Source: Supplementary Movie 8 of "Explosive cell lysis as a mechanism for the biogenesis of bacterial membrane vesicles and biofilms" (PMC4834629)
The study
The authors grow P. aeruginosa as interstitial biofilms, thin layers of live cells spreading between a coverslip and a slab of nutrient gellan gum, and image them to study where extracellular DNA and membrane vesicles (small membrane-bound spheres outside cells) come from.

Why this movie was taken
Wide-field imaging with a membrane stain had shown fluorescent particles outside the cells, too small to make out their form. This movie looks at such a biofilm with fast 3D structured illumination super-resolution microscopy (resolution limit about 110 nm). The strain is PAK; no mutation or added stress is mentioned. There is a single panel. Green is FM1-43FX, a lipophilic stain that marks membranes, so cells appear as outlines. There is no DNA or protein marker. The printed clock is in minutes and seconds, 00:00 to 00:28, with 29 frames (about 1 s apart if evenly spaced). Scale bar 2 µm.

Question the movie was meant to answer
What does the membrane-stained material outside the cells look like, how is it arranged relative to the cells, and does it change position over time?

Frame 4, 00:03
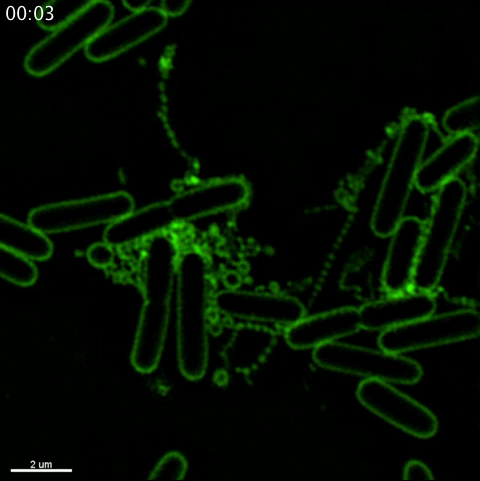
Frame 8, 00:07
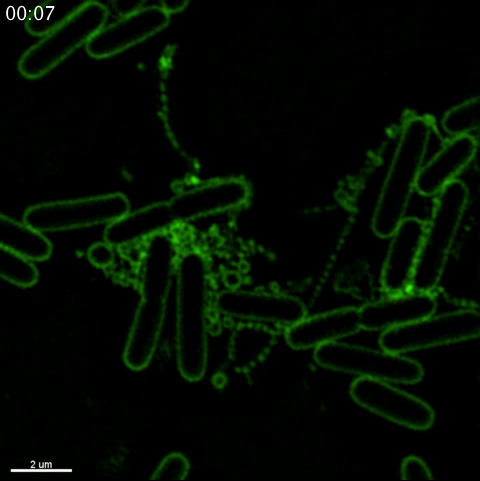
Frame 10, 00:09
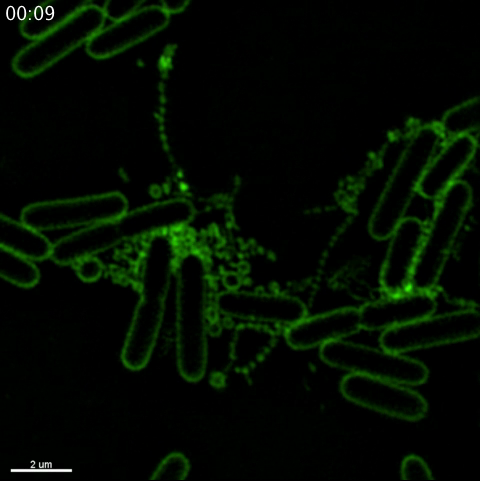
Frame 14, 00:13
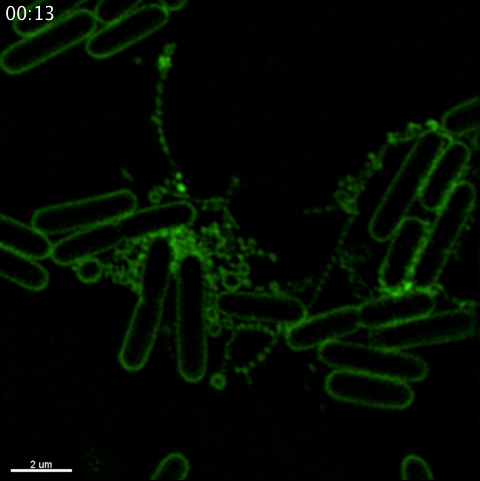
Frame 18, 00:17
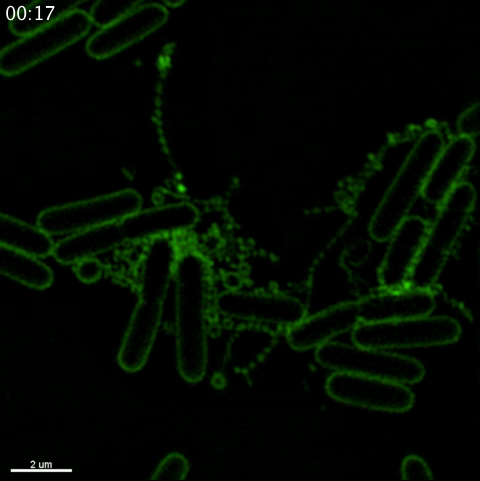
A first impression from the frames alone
A moving cell slips out of a membrane coat that stays behind as a connected strand. Seen: before the slide, the half of the rod nearer the beaded string has a thick, studded outline, while its other half is thin. In the frame after the slide that half is also thin, and a forked, beaded strand remains where the pole had been. It later persists as a free-standing string. Inference: the coat was cohesive, held more firmly to the matrix than to the cell, and peeled off in one step. Cells leaving such sleeves could be one way beaded strings form, besides lysis or blebbing. The coat could be captured vesicles or the cell's own shed outer membrane, and one membrane stain cannot separate these.

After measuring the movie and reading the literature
A bacterium slides out of its membrane coat
In one filmed case, a rod-shaped cell in a living bacterial biofilm jerked back by about 1.6 micrometres out of a bumpy membrane coat, which stayed behind, fixed at two points, as a beaded strand, while the cell kept a normal thin outline.

The observation holds for one rod. Lying across a dense patch of vesicles, it has a thick, studded outline on its right half and a thin one on its left. Between frames 9 and 10 it jerks back by about 1.6 µm with unchanged lumen size. Its cap thins from 262-311 to 164-197 nm, close to the 180-197 nm of its own uncoated half. A forked, beaded strand appears where the pole had been and persists to the end.

That strand is most likely the former coat. Its two end points were already there and hardly move. Its middle had followed the pole for nine frames and then lies about 0.5 µm further inward. A bead at the foot of the long string is dragged about 0.35 µm. The vesicle field shifts by less than a pixel, which argues against drift.

Some numbers are weaker. The strand holds 80-95% of the excess outline signal if frame 9 is the reference, but only 60-75% from frame 8 (my arithmetic). A few width readings failed or disagreed, and the bare wall is slightly brighter than the uncoated half had been, so some coat may remain.

This is one clear event, from the only clearly coated rod seen to slide. Two more places are suggestive only: a bead arc at the right, where distance measurements found no steady widening, and a wisp at the lower right, where no polar coat was seen. An uncoated moving rod left nothing visible. Four other movies, sampled, show no such event, but none has a coated, sliding rod that could test it.

The cause is untested. Debris of an earlier lysed cell is likeliest, because lysis leaves similar fields and the paper finds vesicles with extracellular DNA. This movie has no DNA stain, z-planes or cell-specific marker. Shedding of the cell's own membrane is less likely but not excluded, and neither is a strand that merely rested against the cell. The jerk would fit known pilus slingshots.

The wider claim must be trimmed. The beads existed before the slide, so the cell exposed and rearranged a string rather than making it. The source paper says that chains are tethered to cells and prints this field in its coated state; the passages I read do not describe the peel. Myxococcus is known to leave outer-membrane material behind as it glides. What remains new is one live view of a coat coming off a P. aeruginosa cell in a single jerk.

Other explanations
1. The cell's own outer membrane shed as a sleeve (about 10%). For: Myxococcus deposits its outer membrane. Against: coat on one half only, excess comparable to a whole extra wall, bare wall not dimmer than the uncoated half, lumen unchanged. A self-made vesicle layer from before the movie is not excluded.
2. A separate strand lay against or above the cell and the cell merely passed it (about 12%). For: both end points pre-existed, and the decisive z-plane test cannot be run. Against: the middle followed the pole for nine frames, then lay 0.5 µm inward, and a bead was dragged.
3. Focus, drift or reconstruction artefact (about 3%). Against: vesicle field shift <1 px, and the strand lasts to frame 29.
4. Cause of the jerk: untested. The introduction of PMC4263163 cites pilus slingshots about 20 times faster than pulls, so known motility could suffice; release of the coat or a push by a neighbour is not excluded.

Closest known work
Nearest: PMC3721248 (passages opened): gliding Myxococcus cells leave vesicular and tubular outer-membrane material in slime trails, and tubes appear as two cells move apart. Same: membrane material stays behind a moving bacterium. What is left as new: in P. aeruginosa, an existing coat comes off one living cell in a single jerk and shifts inward, seen live, once.
PMC4158809 (passages opened): Myxococcus vesicle chains attached to and linking cells; no live peeling in those passages.
PMC4834629 (source, passages opened): chains tethered to cells in this very movie; coat loss not described in them.
PMC4263163 (passages opened): pilus slingshots, relevant to the jerk only.
PMC10682433 (abstract only): eDNA-eRNA fibres in P. aeruginosa biofilm, a candidate glue.
Searches were limited (nine, open-access titles and abstracts), so absence in print is not established.

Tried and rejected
Whole-contour widths: rejected because the lower side touches the vesicle mass; only cap and upper flank used. Edge-band signal of the whole distal end rose from 52,931 to 59,539 after the slide because it then includes the vesicle mass; its upper half plus cap fell from 25,660 to 18,627.
Right-cluster bead arc: automatic peak distances showed no steady widening. In the images the pole draws away, then lies close to the arc again by frame 29, and the beads shift too. Downgraded to suggestive.
Lower-right wisp: no coat was seen on that pole, and frames 14-15 are smeared. Suggestive only.
Registration on the long string gave 12-14 px jumps in most frames from 10 on, because the string itself moved or was misregistered; the vesicle field was used instead, and its own shifts after about frame 23 are not usable. Two extra control masks merged with background. A full census of moving poles was not done.

